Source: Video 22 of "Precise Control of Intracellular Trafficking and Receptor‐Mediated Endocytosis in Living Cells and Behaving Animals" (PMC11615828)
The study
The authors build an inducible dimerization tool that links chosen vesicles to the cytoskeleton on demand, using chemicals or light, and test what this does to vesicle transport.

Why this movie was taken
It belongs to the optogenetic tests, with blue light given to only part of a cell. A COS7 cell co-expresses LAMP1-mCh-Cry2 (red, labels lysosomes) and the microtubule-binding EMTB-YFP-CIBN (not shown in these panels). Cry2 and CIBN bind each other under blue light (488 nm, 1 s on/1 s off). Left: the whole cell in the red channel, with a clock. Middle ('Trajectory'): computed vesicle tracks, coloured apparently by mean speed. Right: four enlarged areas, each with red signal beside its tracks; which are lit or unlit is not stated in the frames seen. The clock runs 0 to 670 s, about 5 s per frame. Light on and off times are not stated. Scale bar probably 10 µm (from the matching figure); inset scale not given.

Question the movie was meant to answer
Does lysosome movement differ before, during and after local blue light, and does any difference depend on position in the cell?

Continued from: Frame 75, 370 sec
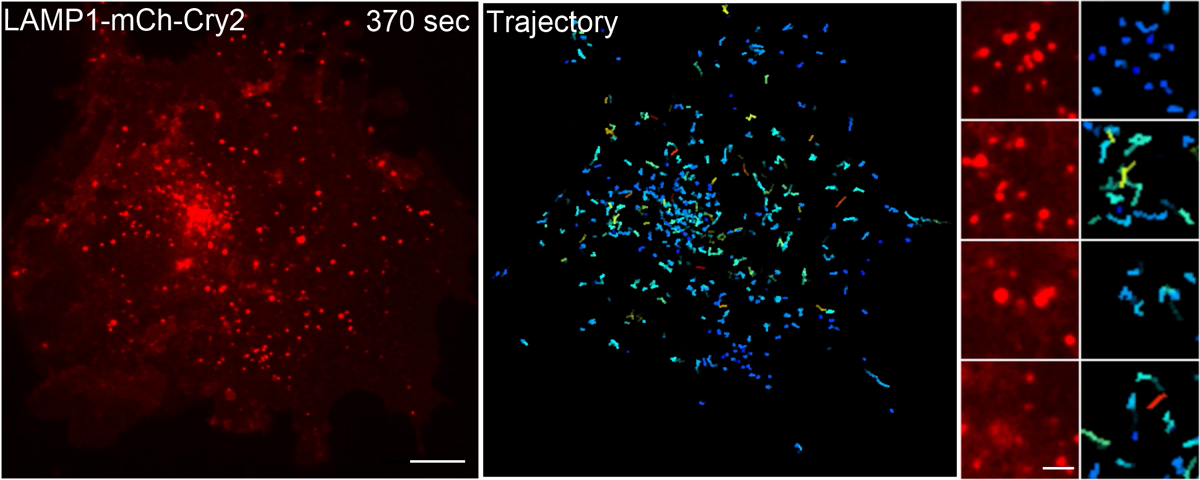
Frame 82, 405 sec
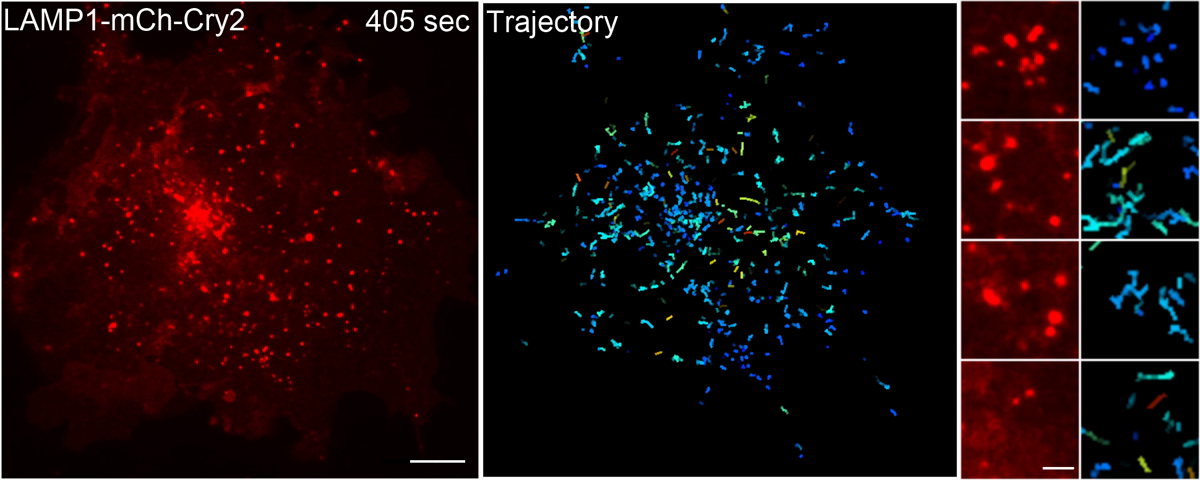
The formerly lit lysosomes are still confined about 40 s after the light ended, so release has not become visible. Their tracks remain short and slow as members jostle within the same group, and their mean step is still about 0.1 µm per 5 s, less than half its value before the light. The group has therefore not returned to its own dark behaviour even though the light is off. Cry2-CIBN pairs persisting in darkness would explain this, since Cry2 reverts over several minutes in other work.

Unlit lysosomes show what unrestrained traffic looks like. In the second area, a large one moves inward until about 390 s, then reverses and retraces much of its path by 405 s, probably as the balance between kinesin and dynein shifts. Another nearby stays almost parked. In the third, the two-lobed body is a single lysosome by 390 s after its partner dims at 380 s, perhaps by leaving focus. The survivor then drifts toward a lysosome that had come in from the edge and paused, and they touch at 405 s. New fast tracks beside the dense cluster lie outside the lit patch, so they do not indicate release.

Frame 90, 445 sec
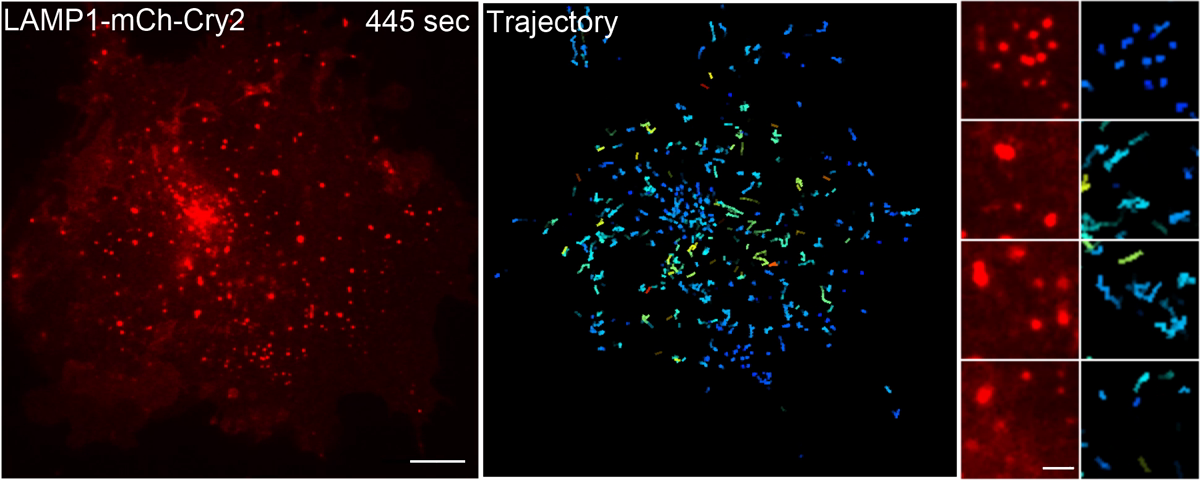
The formerly lit lysosomes still show no release about 80 s after the light ended. The group stays together as separate members, with short, low-speed tracks and no outward run. Their mean step remains near 0.1 µm per 5 s, well below what the same patch showed in its dark baseline, so lingering Cry2-CIBN bonds are the simplest explanation.

The unlit third area shows that close contact need not become fusion. Its touching pair looks like one elongated body at 410 s, is two stacked lysosomes at 420 s, overlaps again at 425 s, then parts from 430 s and stays apart. The partners were probably pulled on separately, by motors on the same or crossing microtubules. Its other large lysosome moves toward the edge and meets one arriving from above by 445 s, while a dimmer one makes a fast run nearby. In the second area, a smaller lysosome closes on a large one by 430 s, leaving an elongated body, most simply a docked pair. Motors therefore remain active outside the lit patch.

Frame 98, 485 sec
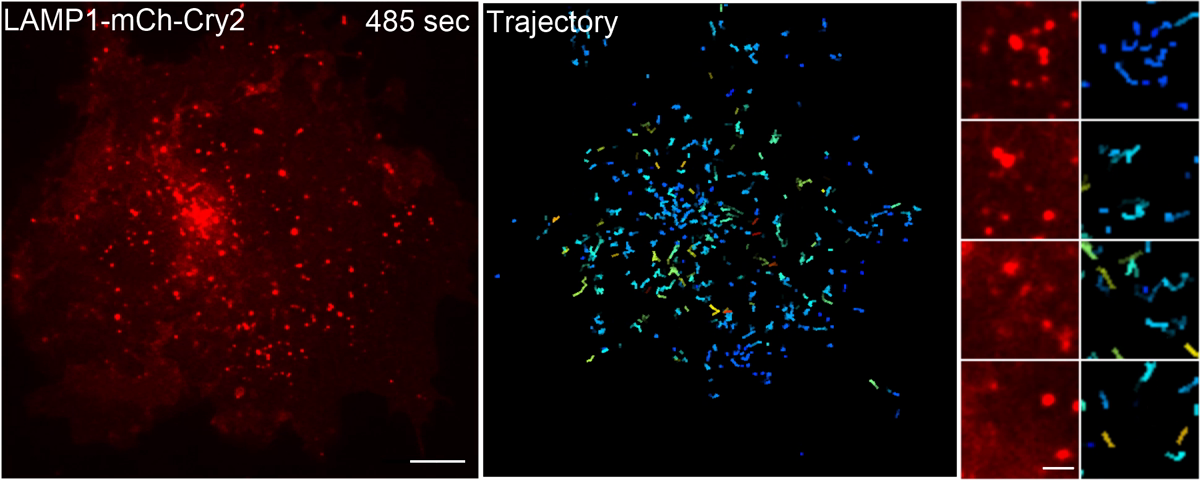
The formerly lit lysosomes now begin to be released, about 90-120 s after the light ended. From 455-460 s their arrangement starts changing between frames again, and tracks that were compact dots at 445 s lengthen into curved paths by 485 s, with some members crowding together. Their mean step rises from about 0.1 to 0.16 µm per 5 s, so both range and speed grow, although few steps are yet long. Cry2 has probably begun reverting, leaving fewer bonds to CIBN, so motors or diffusion can shift each lysosome farther. The rest of the cell does not speed up at the same time, which favours release over a general change. Recovery begins before the roughly 5 min that CRY2-CIBN takes to dissociate in other cells (PMC5309899), as expected if a tether fails once only a few bonds remain.

Unlit lysosomes keep their earlier habits. In the second area, the elongated body splits into two by 455-460 s and they touch again by 480 s, supporting docking over fusion. In the third, two lysosomes meet at 460 s and look like one by 465 s, but that body shrinks by 480 s, so overlap or focus loss remains possible. In the fourth, the large lysosome leaves and short fast runs appear along the lower edge.

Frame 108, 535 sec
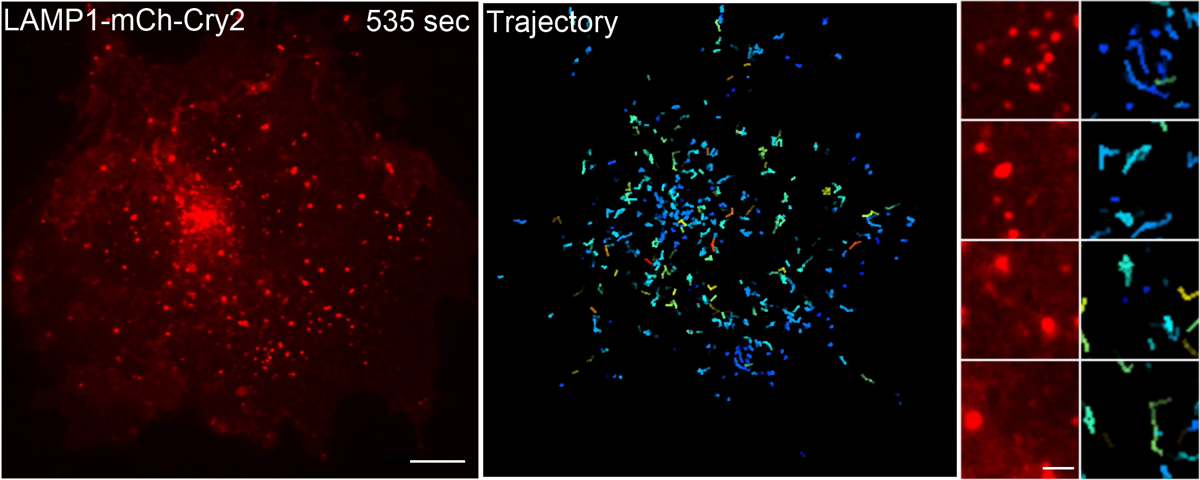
The formerly lit lysosomes continue to loosen about 130-170 s after the light ended, strengthening the case for release. Their mean step reaches about 0.2 µm per 5 s, close to the 0.23 µm seen before light. The group spreads out again, and one lysosome at its lower edge leaves a long, curved, slow path by 520 s. A faster track appears beside the group at 500 s, the first there since before light-off, though it stays short. Probably enough Cry2 has reverted in darkness that fewer bonds to CIBN oppose motors, and a lysosome with few left can run.

Unlit lysosomes supply a caution: in the second area, the nearly parked one begins drifting away from the dense cluster after about 500 s, so slow remobilization also occurs without prior tethering. The docked pair there separates by 495 s. In the third area, a pair merges in outline by 495-510 s, looks like two at 525 s and one at 535 s, again favouring transient contact over fusion. In the fourth, a quick track bends sharply by 495 s, perhaps a lysosome switching microtubules.

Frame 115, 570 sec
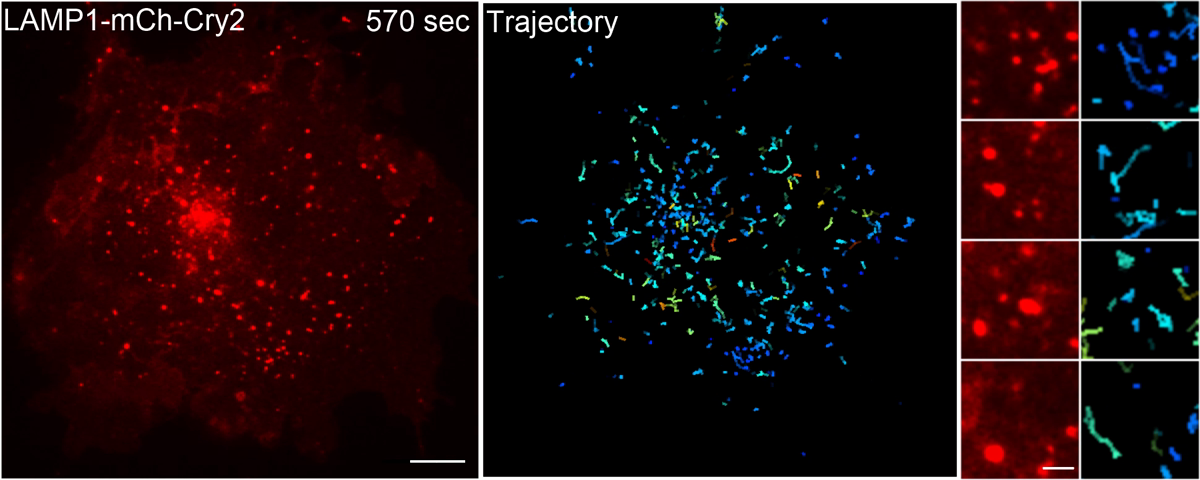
The formerly lit lysosomes have regained most, not all, of their movement 165-200 s after the light ended. Their mean step is about 0.17 µm per 5 s, against about 0.1 µm while tethered and 0.23 µm before the light. The long, slow curved path persists and the members keep rearranging, but most tracks stay compact, no fast run starts, and the short faster track beside the group fades out. Some Cry2-CIBN bonds probably remain on some lysosomes. The evidence so far favours wider wandering, without a return of fast transport.

Unlit lysosomes travel farther. In the fourth area, the large one, nearly parked since about 505 s, advances steadily until about 560 s, leaving a long bent path, so big lysosomes can resume transport after a pause. In the second area, a large one carries a smaller lobe that changes position around it, suggesting a docked partner. Below it, a small lysosome enters at 545 s and approaches a nearly parked one. In the third, a large body moves inward while stretching and turning, perhaps under opposed motor pulls or as overlapping lysosomes.

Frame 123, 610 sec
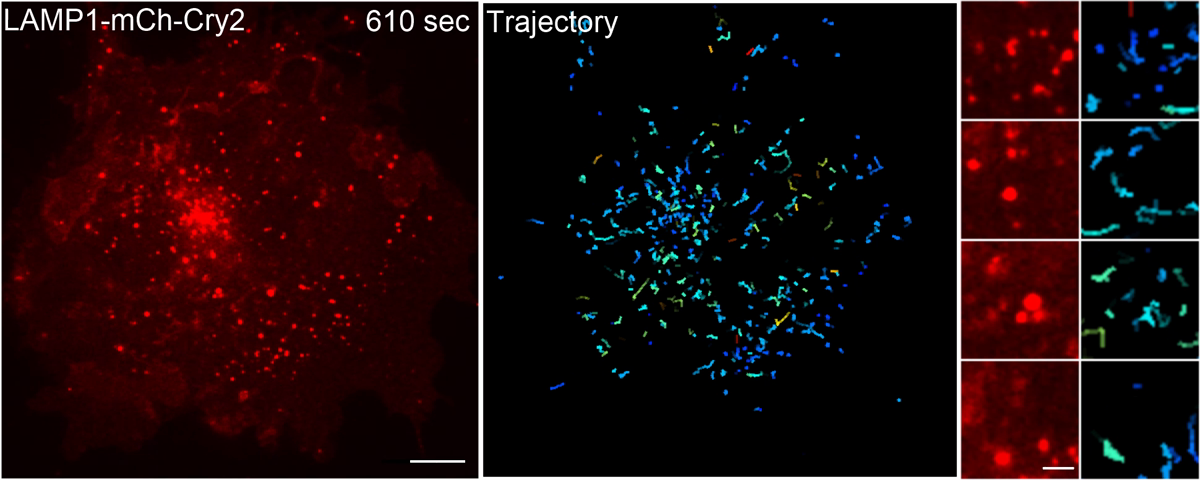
The formerly lit lysosomes are now moving about as much as before the light, 205-240 s after it ended: their mean step is again just over 0.2 µm per 5 s. A very fast track appears at the group's upper edge at 575 s, and by 610 s several members have somewhat quicker tracks, including one running along the area's lower edge. Fewer surviving Cry2-CIBN bonds would let motors win. The very fast track is a single short step that could be a mislinked pair of spots, and many members remain slow, as many were in the dark baseline.

In the unlit third area, the large stretching body repeatedly changes between one and two lobes and resolves into one large and two small lysosomes by 610 s. That favours packing, though fission is possible. In the second area, a small lysosome runs along the lower side from about 585 to 595 s while the large one stays parked. In the fourth, the large one, after its advance, wobbles within a small patch, showing confinement without light.

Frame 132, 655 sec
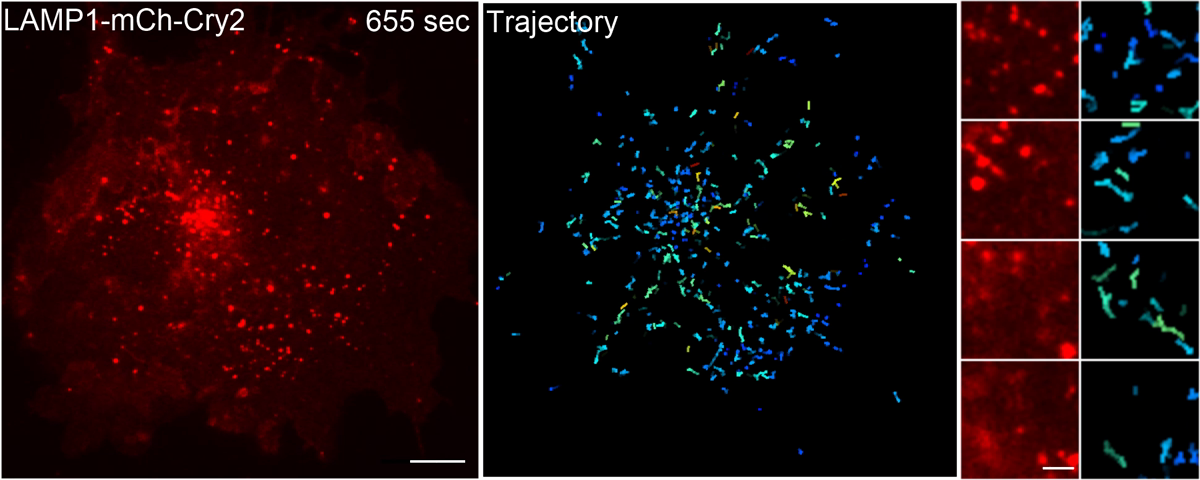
The formerly lit lysosomes keep their recovered movement about 245-290 s after the light ended, as expected once most Cry2 has reverted and few bonds to CIBN resist the motors. Their mean step, about 0.22 µm per 5 s, matches the pre-light value. Several compact tracks in the group have lengthened into strokes by 655 s, and a somewhat quicker zigzag begins at the lower edge from 650 s. The single very fast step at the upper edge has faded without a successor, so the group is again what it was in the dark: fairly slow, but free to rearrange.

Unlit lysosomes also remobilize. In the second area, the large parked one moves outward after 630 s and settles again by 650 s. Beside it, a thin rod takes shape from about 640 s, is roughly 3 µm long at 650 s and looks beaded at 655 s where a lysosome overlaps it. A LAMP1-bearing membrane tubule is the simplest reading, though separate lysosomes lined along a microtubule are possible. In the third, the large lysosome and its small neighbours merge in outline and leave together toward the area's corner, probably docked and hauled as one cargo. The fourth area's large one blurs away between 615 and 630 s, so it probably left focus.

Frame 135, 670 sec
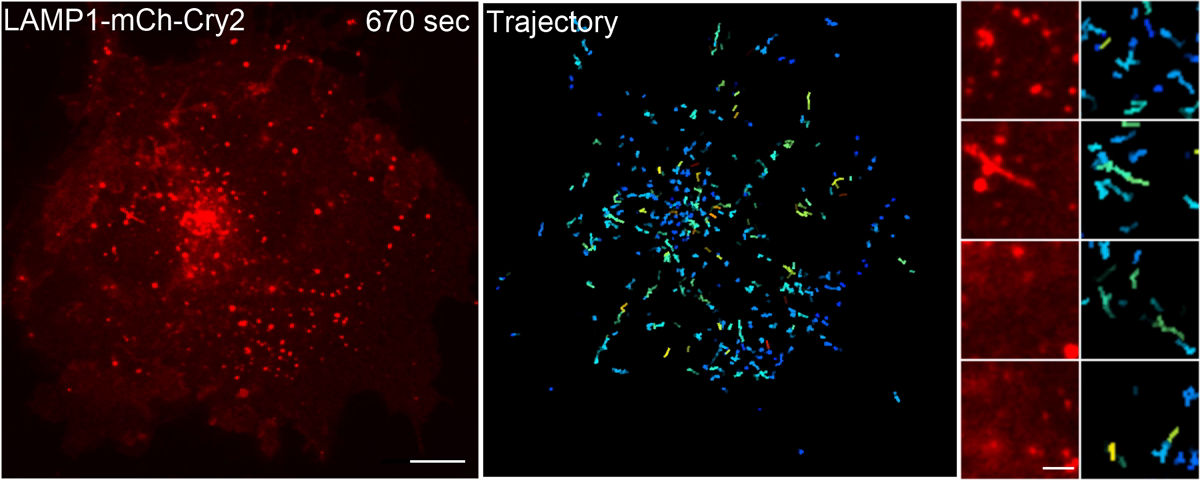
An unlit structure in the second area extends a LAMP1-bearing membrane tubule, a type of remodelling that needs pulling force. It is a smooth curved line by 660 s and reaches about 5 µm by 665-670 s, with a quickening track over it. Motors gripping the tip and pulling along a microtubule would explain this. In other work, lysosomal tubules lengthen toward microtubule plus ends, away from the centrosome, and retract by dynein (PMC12459091), and a lysosomal kinesin, StARD9, is needed for tubulation (PMC10203878). Here the tip advances roughly toward the dense cluster, so dynein, or a kinesin on a microtubule pointing that way, remains possible. Beside it, two large lysosomes touch at 665 s and part by 670 s, one coming to lie against the tubule.

The formerly lit group, about 300 s after the light ended, keeps rearranging as freely as before the light, plus one short fast step at 670 s. New fast tracks in the unlit fourth area show similar bursts elsewhere. Overall, the patch's lysosomes lost more than half their movement in light, kept that low level for about 90 s after it, and then regained it, while the rest of the cell kept moving. That supports local, reversible confinement by Cry2-CIBN, although the binding itself is not shown.

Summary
Motors carry lysosomes along microtubules in this COS7 cell, with runs, reversals and long pauses. Throughout the movie, a dense cluster, probably beside the nucleus, coexists with scattered lysosomes reaching the margin. Before light (0-180 s), speed already varies with place: lysosomes in the thin margin move least, those in the interior most, and the future lit patch lies between, averaging 0.23 µm per 5 s (taking the scale bar as 10 µm).

The light label and circle are present from 185 to 365 s, with onset at 185 s. Blue light should make Cry2 on lysosomes bind CIBN on microtubules, adding bonds that motors must drag against. Within about 15 s the lit lysosomes are confined, stepping only about 0.1 µm per 5 s, while unlit ones keep running, meeting and parting. Light-off brings no immediate release. From 455-460 s the formerly lit lysosomes wander again, and by 575-670 s their steps are back to 0.23 µm, as expected if Cry2 reverts over minutes. The abrupt cell-wide jumps at 185 and 370 s look like acquisition pauses or refocusing, so true intervals across them may exceed 5 s.

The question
Yes, for movement. Local light confines lysosomes reversibly around the lit patch. Mean steps there are 0.23 µm before light, 0.10 µm during it, about 0.10 µm for some 80-90 s after it, 0.16-0.20 µm at 455-570 s and 0.23 µm at the end. Steps over 0.4 µm fall from 17% to 2% and return to 18%. The rest of the cell stays at 0.25-0.26 µm throughout, and no unlit patch of the same size fell as far. In a companion movie with light over the whole cell, movement falls across the cell and recovers gradually over minutes. Position also matters: marginal lysosomes take short steps without light (about 0.14 µm), so slowness alone does not identify tethering; the change with light does. This is one cell, and binding itself is not shown, since EMTB-YFP-CIBN is absent from these panels. A CIBN-lacking cell under the same light is needed to exclude an effect of light alone.

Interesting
1. Membrane tubules form in unlit areas: one in the second area from about 640 s, some 3 µm long at 650 s and 5 µm by 670 s, and a brief one in the fourth at 310 s. Motors may pull membrane out for remodelling, as in other cells (PMC12459091, PMC10203878). I am fairly confident of the tubules, but not of their cause. Faster imaging with labelled microtubules and kinesin or dynein inhibition would test it.

2. Lysosomes repeatedly touch, look like one body, then separate (for example, 410-430 s in the third area). This suggests docking, perhaps with brief content exchange, as proposed for kiss-and-run (PMC8186482), more often than full fusion. Confidence is moderate because overlap and focus confuse it. Two-colour lumenal dextran, imaged faster in 3D, would reveal mixing.

3. Slowing reaches past the circle: within about 4 µm outside it, mean steps fall from 0.30 to 0.18 µm in light and return to 0.25 µm after it. Scattered light, or activated Cry2 leaving on moving lysosomes, could explain this. Confidence is moderate because few lysosomes lie there. Imaging the YFP and mCherry signals with smaller and differently placed spots would separate the two.

